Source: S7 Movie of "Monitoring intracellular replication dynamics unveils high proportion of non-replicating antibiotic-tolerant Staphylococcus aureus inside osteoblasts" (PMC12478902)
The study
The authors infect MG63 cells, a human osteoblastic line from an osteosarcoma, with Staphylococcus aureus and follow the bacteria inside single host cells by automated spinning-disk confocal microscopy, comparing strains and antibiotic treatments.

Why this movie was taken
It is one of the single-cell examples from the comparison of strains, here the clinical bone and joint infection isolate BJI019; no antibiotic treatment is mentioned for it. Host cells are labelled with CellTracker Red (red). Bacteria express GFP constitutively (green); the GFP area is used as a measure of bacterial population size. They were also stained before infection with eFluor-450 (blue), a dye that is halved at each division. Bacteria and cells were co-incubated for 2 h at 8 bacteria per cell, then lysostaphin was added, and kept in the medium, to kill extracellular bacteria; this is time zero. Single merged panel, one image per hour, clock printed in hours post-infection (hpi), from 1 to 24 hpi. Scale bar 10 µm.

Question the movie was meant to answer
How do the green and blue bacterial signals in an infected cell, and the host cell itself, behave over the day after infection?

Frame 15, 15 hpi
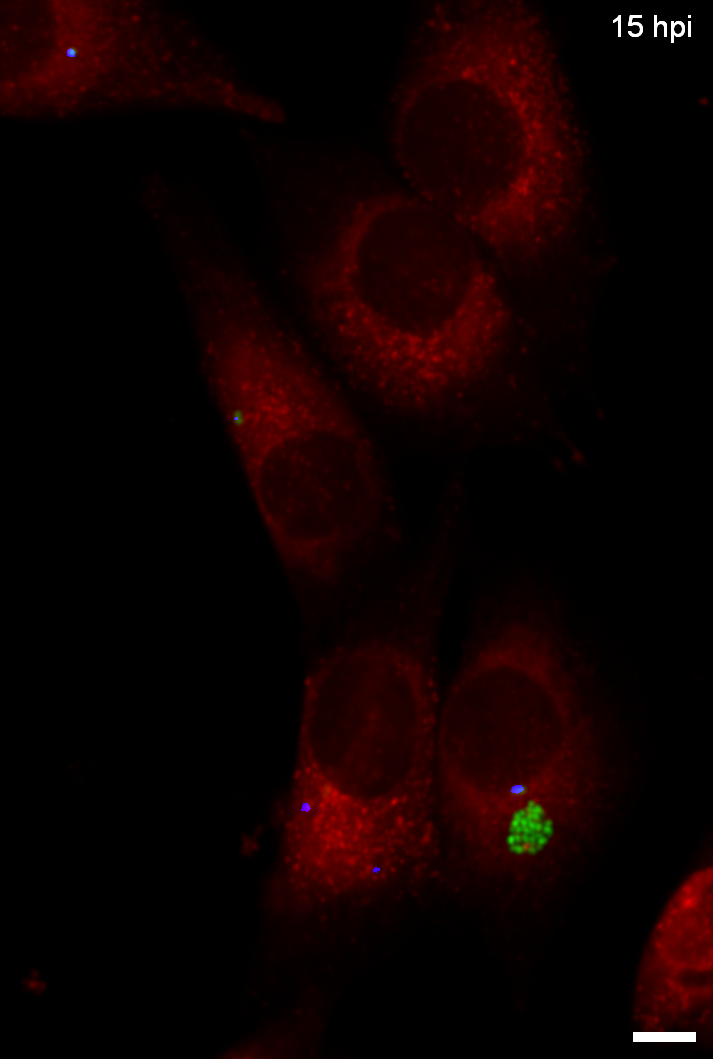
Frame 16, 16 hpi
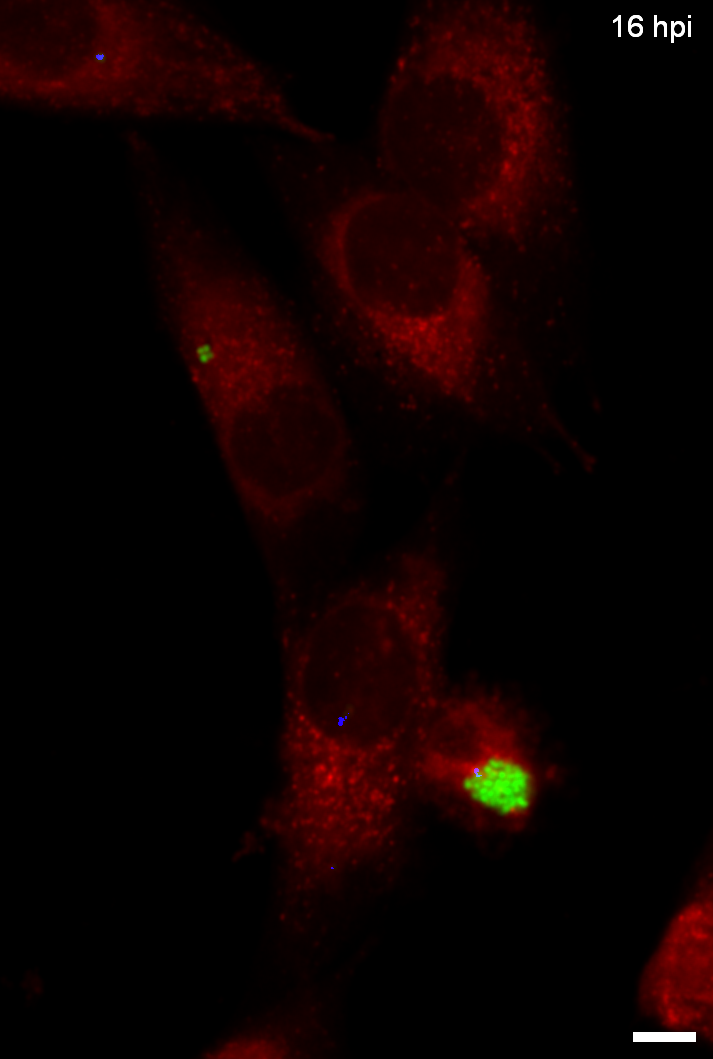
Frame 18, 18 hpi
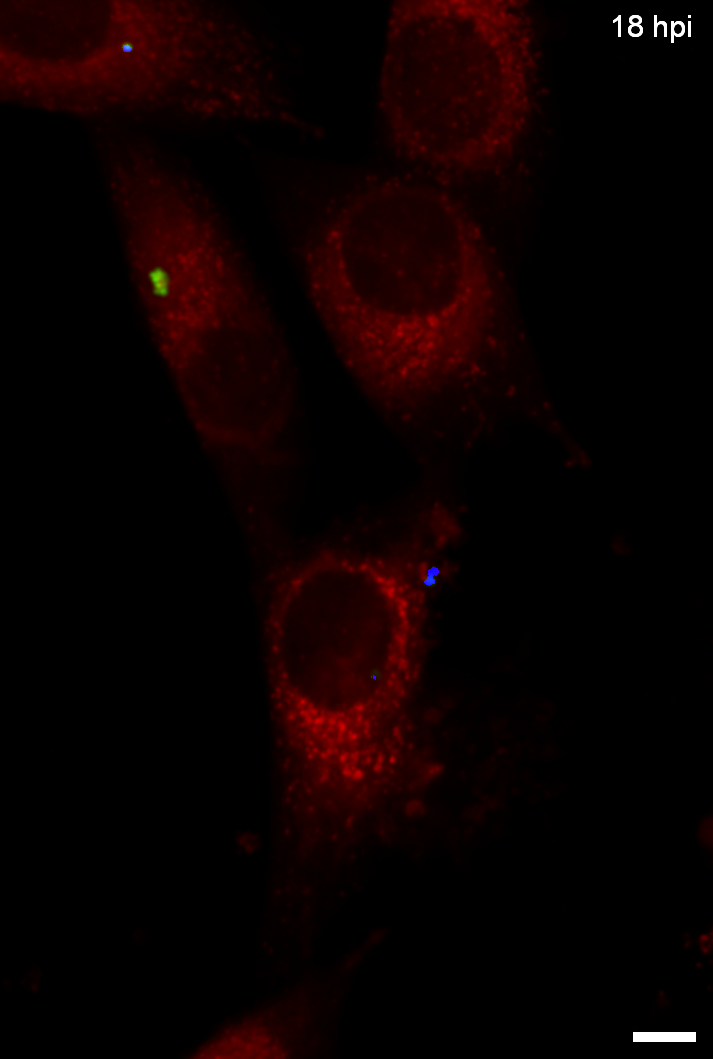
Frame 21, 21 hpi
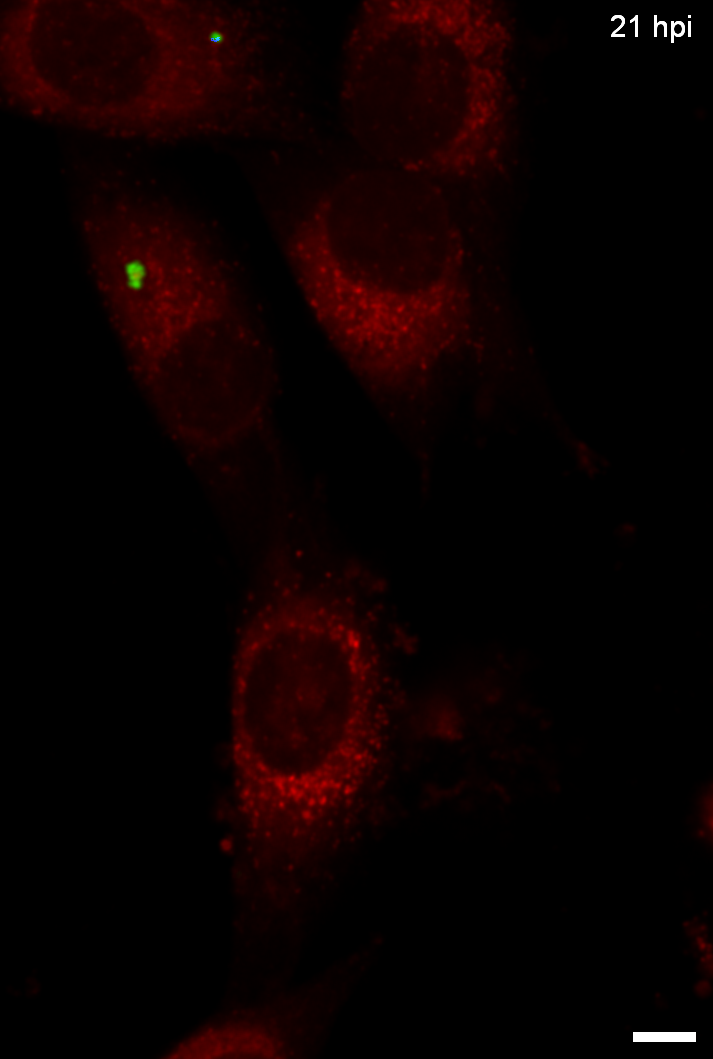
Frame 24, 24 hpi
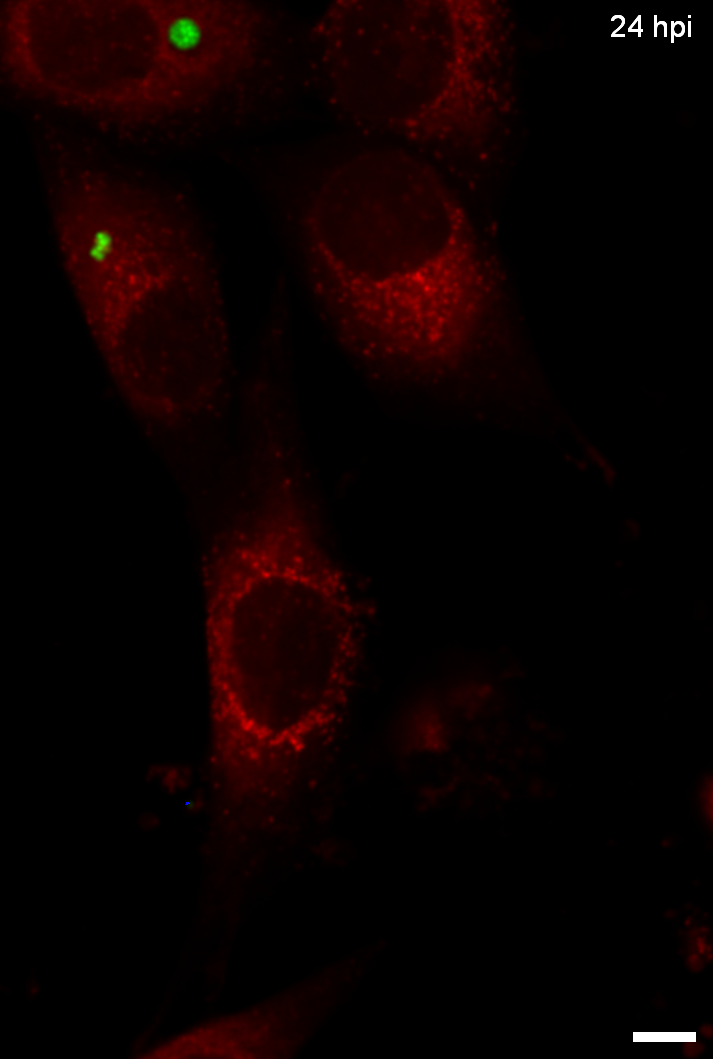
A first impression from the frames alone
The third burst grows as a smooth compact ball, and its host may already tolerate a load like the one that preceded two deaths. Seen: the first and second bursts looked like flat, loose clusters with separable cocci before their hosts collapsed. The third is a round ball about 3.5 µm wide at 23 hpi and 5 µm at 24 hpi, and its host stays spread with a clear nucleus. Inference: if the ball is a filled sphere of roughly 1 µm cocci, it could hold tens of bacteria by 23-24 hpi, at or above the approximate thirty visible in the other hosts. A closed vacuole could confine both bacteria and toxins, whereas loose clusters could be cytosolic. If so, cluster shape would predict host survival better than load.

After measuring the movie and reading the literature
Round bacterial ball does not show host tolerance
Late in the movie one bone-like cell carries a tight, growing ball of bacteria and still looks healthy, but the movie ends before the ball covers as much area as the clusters in the two cells that died, so it does not show that a compact ball is better tolerated.

The first reader saw that the last burst is a smooth ball in a healthy-looking cell, and proposed that this host already tolerates a load that preceded two deaths. The ball is real (1 cell); the comparison fails on the measure available. Tests that would settle it, z-stacks, an escape marker and imaging past 24 hpi, cannot be run here.

The ball grows from one blue-labelled spot, from 2.3 to 18.3 um2 between 21 and 24 hpi, doubling about hourly. It is 3.3 um wide at 23 hpi and 4.8 um at 24 hpi and nearly circular. Its host keeps its spread shape, nucleus and red signal.

Both dying hosts carried more in their last spread frame, 65 and 39 um2, and rounded within an hour. The second host was spread at 11 um2 and at 39 um2, so a spread host at 18 um2 is unremarkable. Against this, area underestimates a sphere: a filled ball would hold 39-67 cocci, a single layer about 20.

The contrast in shape is also weaker than stated. Burst 2 was a compact two-lobed cluster until 14 hpi, loosened at 15, and its host rounded at 16. The ball may be at that earlier stage, though this order also fits vacuole rupture before death.

Other movies show that compactness does not prevent lysis: the smooth cluster in S5 reached 423 um2 and its host was lost within an hour. They do not exclude a delay. Four loose clusters had smaller areas before loss (65, 39, 103, and an edge-cut 227 um2); only S4 went higher, 511 um2, in a host already dimming. Strains differ, and HG001, the strain of S4 and S5, replicates more before lysis. In the present movie the arrested neighbour survives to 24 hpi with a bilobed, not round, cluster.

The source paper already covers the sound part: irregular and constrained circular fast phases within a strain, and BJI019 with most fast phases ongoing at 24 hpi in intact hosts. It links constrained circles under ciprofloxacin to vacuoles. The ball is visible, undiscussed, in Fig 3C. Vesicle residence with less lysis is shown with markers in endothelial cells, and load and death are separated in epithelial cells.

Best reading, inferred: an ongoing constrained fast phase truncated by the end of recording. What remains open is whether shape or loosening predicts death at matched number.

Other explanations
1. A closed vacuole gives tolerance, so shape predicts survival better than load: about 8%. For: round growing ball, intact host, points (i)-(iii) above. Against: recording ends too early, the ball has less area than 2 of 2 dying hosts, and the 1 of 1 large compact cluster followed to its end (S5) lost its host.
2. Start of an arrested phase like the neighbour (8.5-10.0 um2 from 17 to 24 hpi): about 5%. Against: the ball is past that size and still doubling; the arrested cluster is bilobed (eccentricity 0.77-0.83), so in this one cell survival to 24 hpi did not need a round cluster.
3. Roundness produced by tight packing, focus or blur without a vacuole: about 25%; it concerns the cause of the shape and can hold together with the best reading. Faint substructure is visible at 24 hpi; objective 40x/0.95.
4. Saturation, splice or drift artefact: under 2%.

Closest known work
Nearest: PMC12478902 (source, opened). Same: constrained versus irregular shapes, vacuole suggestion, growing bacteria in intact BJI019 hosts at 24 hpi. Left over: only whether shape or loosening predicts host survival at equal number, which this movie does not establish.
PMC8043190 (opened): S. aureus lacking PSM alpha/beta stays in vesicles of endothelial cells, can replicate there, lyses hosts less and persists longer; same vacuole-tolerance idea, shown with mutants and markers, no cluster-shape measure.
PMC8443034 (opened): after escape, staphopain A drives epithelial cell death; without it more bacteria accumulate and death is delayed. Same separation of load from death, by a different route.
PMC5515828 (opened): single endothelial cells either lyse after proliferation, control transient growth or hold persisters; no shape measure.
PMC5025175 (search abstract only): phagosome disruption and host killing depend on PSM.

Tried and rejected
Automatic peak counting of cocci (undercounts packed clusters). Sphere volume as proof of equal load: rejected, no z-information, range about 20-67. S6 as evidence on tolerance: its compact cluster (9.4 um2, solidity 0.96) dispersed at 11 hpi and vanished at 12 hpi with the host alive, so looseness there preceded loss of bacteria, not of the host. S4's 13 hpi hollow: cell not followed at 14 hpi. S2: only small slow clusters, about 2-8 um2. My earlier wording that S4 tolerated more than S5 was withdrawn, because the S4 host was already dimming at its 511 um2 frame.

